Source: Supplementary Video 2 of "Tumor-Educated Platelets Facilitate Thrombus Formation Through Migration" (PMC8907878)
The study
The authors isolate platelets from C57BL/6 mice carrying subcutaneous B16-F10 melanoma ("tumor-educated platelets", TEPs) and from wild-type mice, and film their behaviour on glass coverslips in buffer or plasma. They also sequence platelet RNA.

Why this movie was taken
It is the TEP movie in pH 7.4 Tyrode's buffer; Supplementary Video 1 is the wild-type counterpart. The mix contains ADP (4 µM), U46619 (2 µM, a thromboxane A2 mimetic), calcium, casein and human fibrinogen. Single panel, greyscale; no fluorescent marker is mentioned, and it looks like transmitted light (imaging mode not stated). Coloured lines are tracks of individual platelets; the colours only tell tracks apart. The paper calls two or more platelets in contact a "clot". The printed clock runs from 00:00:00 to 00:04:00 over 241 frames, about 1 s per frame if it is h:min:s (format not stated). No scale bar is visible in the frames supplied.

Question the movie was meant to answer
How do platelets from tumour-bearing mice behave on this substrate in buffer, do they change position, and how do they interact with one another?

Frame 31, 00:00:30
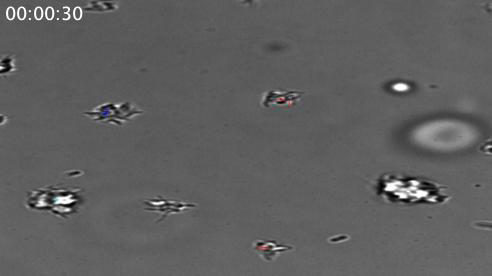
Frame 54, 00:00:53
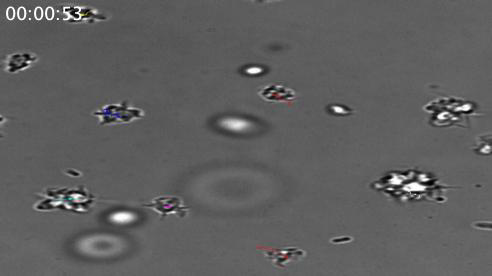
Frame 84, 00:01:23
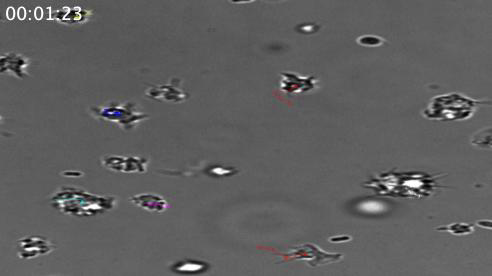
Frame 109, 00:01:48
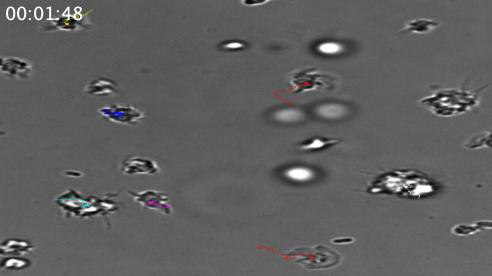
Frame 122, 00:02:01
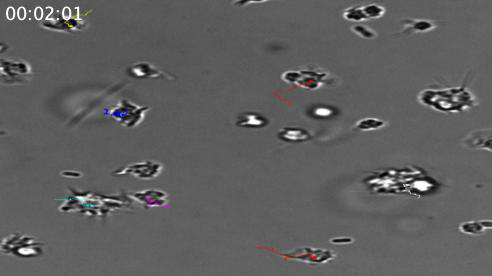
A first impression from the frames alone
Floating platelets carry long flexible tails well before the failed-contact thread. Seen: a floating body has a short tail at 0:34 and 0:41, a wavy tail more than twice its body length at 0:48, and only a short one at 0:53 (identity between samples is likely, not proven). Separate floating bodies at 1:23 and 1:29 also have a trailing process. The notes describe a carried thread only from about 3:20 and treat it as the possible remnant of a failed bond. Inference: some tails may exist before any visible contact, as slack membrane tethers, long filopodia or proplatelet-like extensions that could act as fishing lines. A tether pulled from an earlier, unseen contact is possible. The apparent length change could be the tail entering and leaving focus.

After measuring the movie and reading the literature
Floating platelets carry flexible tails, in healthy mice too
Of three tailed floating platelets checked, only one, with a short tail, was never seen overlapping another platelet first; the two long tails each last one frame, and healthy-mouse platelets show tails too, so the "fishing line" idea is untested.

What could not be tested comes first. The claim that long tails exist before contact needs labels, depth and finer time sampling, none of which this movie has, and the chance of a loose thread passing a body could not be computed. The available test, following each tailed body backwards, came out against it for both long tails: 2 of 2 had overlapped an attached platelet. Only 1 of 3 tailed bodies, with a short process, had not.

The short process is secure. Near the upper right edge a floating body shows it clearly at frames 88-90, faintly at 84-86. It bends with the body, shortens at 91 and is gone at 92; the body then settles and spreads. No overlap is visible back to about frame 74, though linking before frame 85 is by nearest match and events outside the field are unknown. An activated platelet extending a filopodium before landing explains this; it is published (PMC7281675).

The long lines at frames 49 and 84 are above background but last one frame each. The reader's single body at 0:34-0:53 is at least two. The frame-49 body abuts the tracked platelet at frames 45-47; the frame-84 body overlapped a left-hand platelet at about frames 71-77. Overlap in projection is not contact, so a pulled tether is possible, not shown. Loose threads of similar length drift by unattached, so a passing thread is possible too, although both lines meet their bodies closely.

Tails are not special to the tumour sample: the wild-type buffer movie has floating bodies with processes, a one-frame wavy thread at frame 230, and loose threads. Rates were not measured. Plasma movies 3 and 4 were only sampled; 5 and 6 were not inspected. Focus may hide tails, but it is not the whole story: the bodies at frames 49 and 84 are partly defocused when their tails show, and the short process shrinks at 91 with the body's focus unchanged.

The paper does not report tails on floating platelets. Its Figure 1E labels the same scenes 15, 30 and 45 min at about frames 79, 163 and 241, about 11 s per frame, and the movie is stretched horizontally. That weakens identity linking and any 'before contact' claim.

Conclusion: filopodia on activated floating platelets are ordinary. What the long threads are is untested; detached platelet tethers are known, formed on anchorage under flow (PMC13385270).

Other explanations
Independent thread passing a body at f49/f84 (fibre, fibrin strand, detached tether, filamentous microbe): about 30% for the long tails. For: free threads, one-frame duration, rod-shaped objects on the glass. Against: the line abuts the body both times. No chance-overlap rate could be computed, because the thread detector was unreliable.
Membrane tether pulled from an earlier contact: about 25% for the long tails. For: 2 of 2 long-tailed bodies overlapped an attached platelet shortly before; wild-type f222-233 shows a floating body visiting a platelet with a long process, a thread near the body at f230. Against: projection only; no thread seen being drawn out; body (c) shows no contact in view.
Proplatelet or preplatelet extension: about 10%. For: tadpole shape with tapering tail. Against: no bead at the tip, short, vanishes within about 2 frames, and the body then spreads like an ordinary platelet.
Motion blur or compression: under 5%. Line wavy and above noise, neighbours sharp.
Fishing lines that help capture: under 5%; 0 of 3 tails is seen to capture anything.

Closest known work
Nearest, PMC7281675 (opened, passages): live DIC of platelets near a surface; its model has a platelet extending filopodia while floating, before firm attachment, on collagen IV. Same: processes before attachment. Differs: ventral, sensing the substrate; no long wavy thread. Left as new: only the long one-frame threads (2 events) and the loose threads, both unidentified.
PMC13385270 (opened, passages): platelet tethers up to 30 µm, some detached, formed on anchorage under flow; free-flowing platelets formed them only upon attachment; essentially absent in healthy controls. Same: long threads, attached or loose. Differs: flow, labels, disease; argues for tail-after-contact.
PMC3667798 (opened, passages): comma and dumbbell proplatelets in mouse blood, rare in static wild-type samples. Same: tailed outline. Differs: tubulin-based, shear.
PMC4776100 (abstract only): filopodia during spreading.

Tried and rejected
An automatic ridge detector fired in nearly every frame, mostly on defocus rings and spread-platelet edges, so its counts are not used. A stricter filter picked the f49 tail and several loose threads, but missed the clear f186 thread and the f84 line, and its printed totals were lost; so no tail frequency, chance-overlap rate or tumour/wild-type comparison is given. A check returned nothing. Region SDs at f90 and wild-type f230 are contaminated by bodies entering the box (f230 reads LOWER than its neighbours), so those cases rest on the images.

